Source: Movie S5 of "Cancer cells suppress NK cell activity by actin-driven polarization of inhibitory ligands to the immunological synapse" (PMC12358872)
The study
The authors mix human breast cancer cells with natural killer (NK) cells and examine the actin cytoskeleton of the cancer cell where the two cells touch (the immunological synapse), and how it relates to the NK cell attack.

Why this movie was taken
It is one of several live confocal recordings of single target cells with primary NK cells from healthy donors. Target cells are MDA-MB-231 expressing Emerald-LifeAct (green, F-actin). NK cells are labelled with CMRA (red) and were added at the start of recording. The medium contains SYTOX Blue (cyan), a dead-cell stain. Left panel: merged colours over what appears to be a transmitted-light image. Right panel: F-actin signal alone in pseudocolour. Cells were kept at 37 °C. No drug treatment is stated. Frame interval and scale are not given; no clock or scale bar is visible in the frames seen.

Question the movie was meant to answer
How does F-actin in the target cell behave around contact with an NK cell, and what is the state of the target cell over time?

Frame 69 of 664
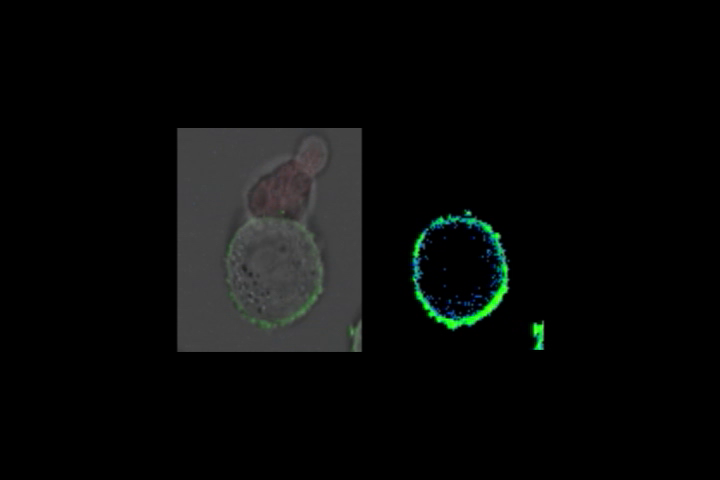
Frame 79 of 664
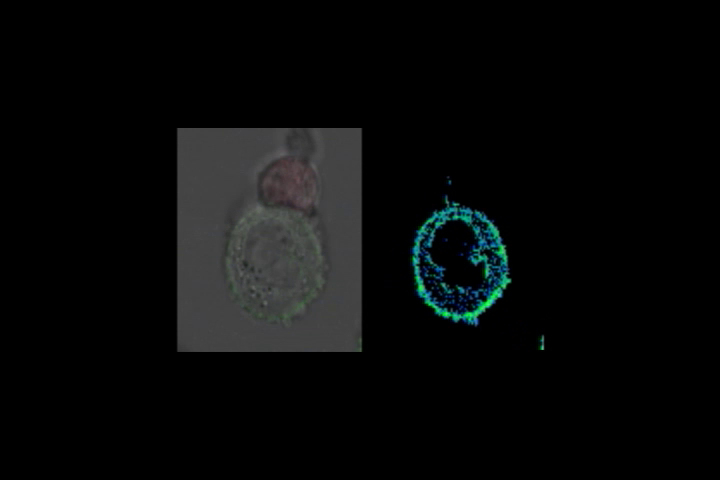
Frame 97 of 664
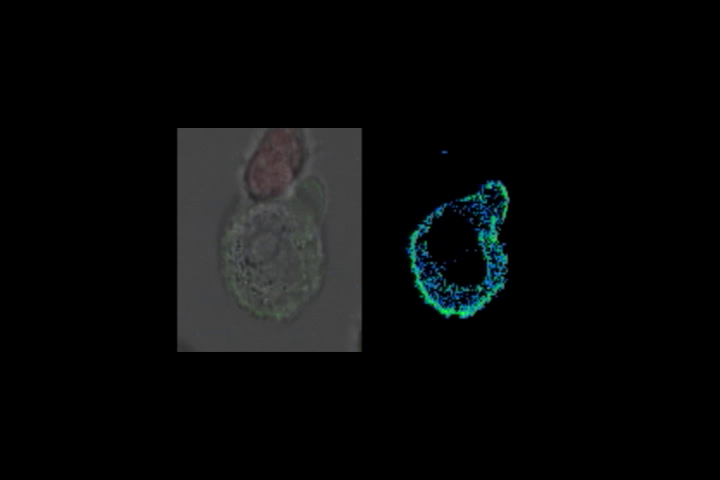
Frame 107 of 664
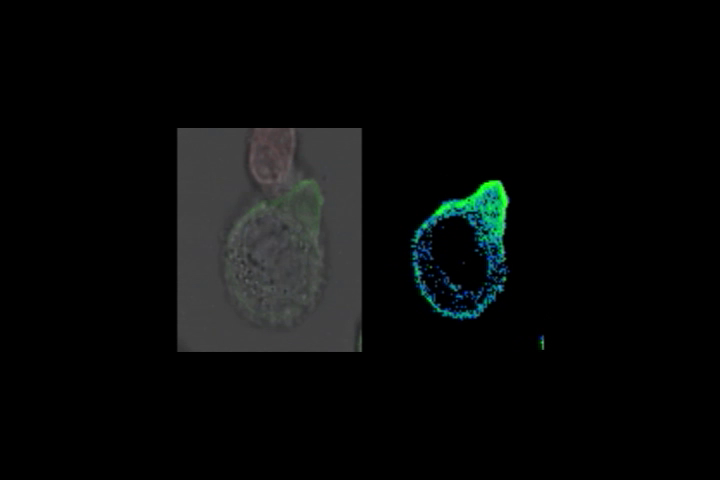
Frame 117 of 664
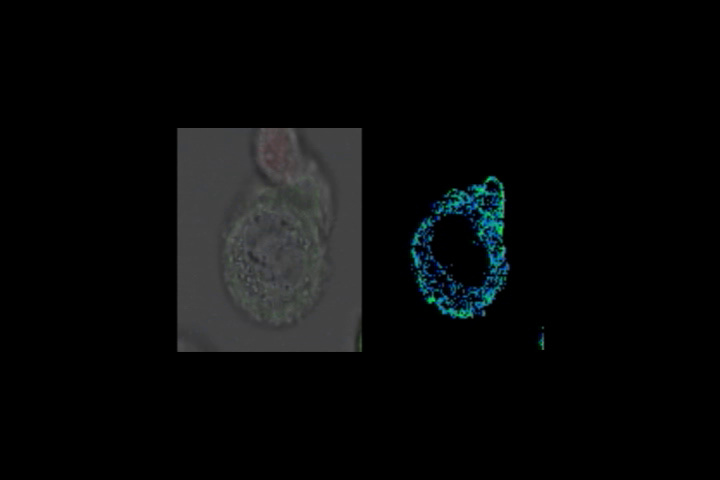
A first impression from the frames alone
Cortex-to-cytoplasm LifeAct switch precedes detectable dye, and the nuclear space stays dark. Seen: in one recorded step (76 to 79) the cortex thins and the cytoplasm fills with LifeAct signal, two recorded steps before SYTOX is detectable at 97. The probable nuclear space remains dark. Known: small LifeAct-fluorescent protein fusions can usually diffuse into nuclei, and calcium can shift actin from cortex to perinuclear region through INF2. Inference: reporter simply freed from the cortex should also raise nuclear signal, so the dark nucleus somewhat favours cytoplasmic F-actin or bound reporter. This may be an early optical sign of a perforin hit, ahead of dye entry.

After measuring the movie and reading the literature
Attacked cancer cell's actin signal abruptly turns inward
In this one killed cancer cell, the bright actin rim fades and actin marker appears inside the cell within one recorded step after an NK cell attaches, but the movie cannot show that this comes before the membrane starts to leak or what causes it.

What cannot be tested comes first: these files hold no calcium, perforin, INF2, second-probe or z-stack data, so the cause of the switch and whether the inner signal is filaments remain open. The claim that it precedes dye is secured in 0 of 3 killed cells.

What is seen: in S5, once the NK cell is seated, the target's actin picture changes within one recorded step, about 66 seconds by Fig. S1E times. The distal rim falls from 15.7 to 6.3 units and a band 16-24 pixels inside rises from 0.4 to 2.3. Inner filling, flat for six steps, makes its largest jump of 60 steps. The unthresholded panel agrees. Total green drops, so marker is not merely moved within the plane.

The nuclear space stays dark as displayed, with a weak rise that compression makes hard to judge. Nuclear blue is near zero for six steps, then 0.72, 0.88, 1.70 and 2.31 from step 79; background once reached 1.39. Dye entry is clear by 97, possible from 79.

The other two killed cells change too, but differently. S4 fills from the synapse side over three steps, keeps its distal rim, and gains green overall; S6 loses its rim in the same step as blue appears. The full pattern is therefore 1 of 3. None of three survivor movies showed it on sampled sheets; measured rises were at most 0.08 in S1 and 0.12 in S3, and S2 could not be tracked. Focus is not fully excluded: the S5 neighbour fragment changes at 79 and the S4 neighbour dims slightly, although S6's stays constant.

The nuclear argument does not stand. An unattacked living S4 neighbour has bright cytoplasm and a dark nucleus, as do live S1 and S3 cells.

The likeliest reading is an early attack response. Membrane perforation or calcium entry moves actin inward within a minute (PMC5140269), a pore-forming toxin disassembles cortical actomyosin (PMC6669444), and CTL perforin hits cause target calcium events (PMC8410835). But the known reset reverses and this does not; passive collapse of a dying cortex is about as likely. Fig. S1D-F displays parts of these changes without describing them in the passages read. What is left as new is one NK-attacked cell with a non-reversing form of a known response: worth a calcium co-imaging test, not a claim.

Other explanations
1. Passive or proteolytic cortex collapse with freed LifeAct, about 35-40%. For: falling total green in S5 and S6, no recovery, blue possibly in the same step. Against: S4 total rises 91k, 102k, 103k, 112k; freed small probe might be expected in the nucleus, but see 2.
2. Dark nucleus is ordinary for this reporter and section. Strongly supported: a living unattacked neighbour in S4 has cytoplasmic green 18-28 and nuclear 1.6-4.6 through step 141; live S1 and S3 cells have dark nuclei. The first reader's nuclear argument gives little evidence for bound probe. Slight counter-evidence: S4 nuclear green falls 2.2 to 1.0 while cytoplasm fills, but one second nuclear spot rose 3.3 to 7.6, probably cytoplasm overlap.
3. Focus or cell shift, about 10-15% as sole cause in S5. For: transmitted-light detail changes and the lower-right neighbour fragment shrinks at 79, and no z-stack exists; in S4 the neighbour dims 21.3 to 17.9 at the switch step. Against: the S5 change persists for many steps and is followed by bleb and dye; the S4 neighbour dims while the target fills; the S6 neighbour is stable.
4. Bleaching or display scaling, under 5%: inner unthresholded green rises.
5. Dye precedes or coincides with the switch: not excluded in S5 or S6.

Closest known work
Nearest: PMC5140269 (opened, passages), calcium-mediated actin reset. Same: cortical loss with intracellular actin within 60 s of calcium entry or membrane perforation, LifeAct, breast cancer cells (MCF-7). Differs: reverses in minutes, INF2 and calcium measured, no NK attack. What is left as new: a similar-looking but non-reversing change in an NK-attacked target, fully seen in one cell.
PMC6669444 (opened, passages): perfringolysin O; same = pores, cortical disassembly, perinuclear actomyosin, permeability dye; differs = bacterial toxin, recovery, F-Tractin.
PMC8410835 (opened, passages): perforin-dependent target calcium events (median 30 s) and NLS-GFP leakage under CTL; no target actin readout in passages read.
PMC10585106 (opened, passages): review by the same group; no such post-hit switch in passages read.
PMC12868199 (not opened, abstract): INF2 perinuclear actin rim.
Seven title/abstract searches gave no paper showing this in an NK target; they cannot exclude one.

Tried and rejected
Fixed ellipse on all S5 steps was misaligned; replaced by per-step hulls. The automated hull merged neighbours in S4 and S2, and failed in S6, where it gave no jump (inner filling 0.39, 0.49, 0.49); those values are not used. S4 was re-measured with fitted ellipses and S6 with a fixed box. S4's largest inner-filling rise (frame 487) was treated as a probable segmentation jump; it was not inspected. Single-frame dye onset was rejected as a clock. My earlier wording that S4 fills in one step was wrong as a measurement: the rise spans three steps. The blue test in S4 is also weak at early steps because of background. Tests that could not be run: calcium, perforin-null NK cells, INF2 loss, second probe, raw z-stacks.

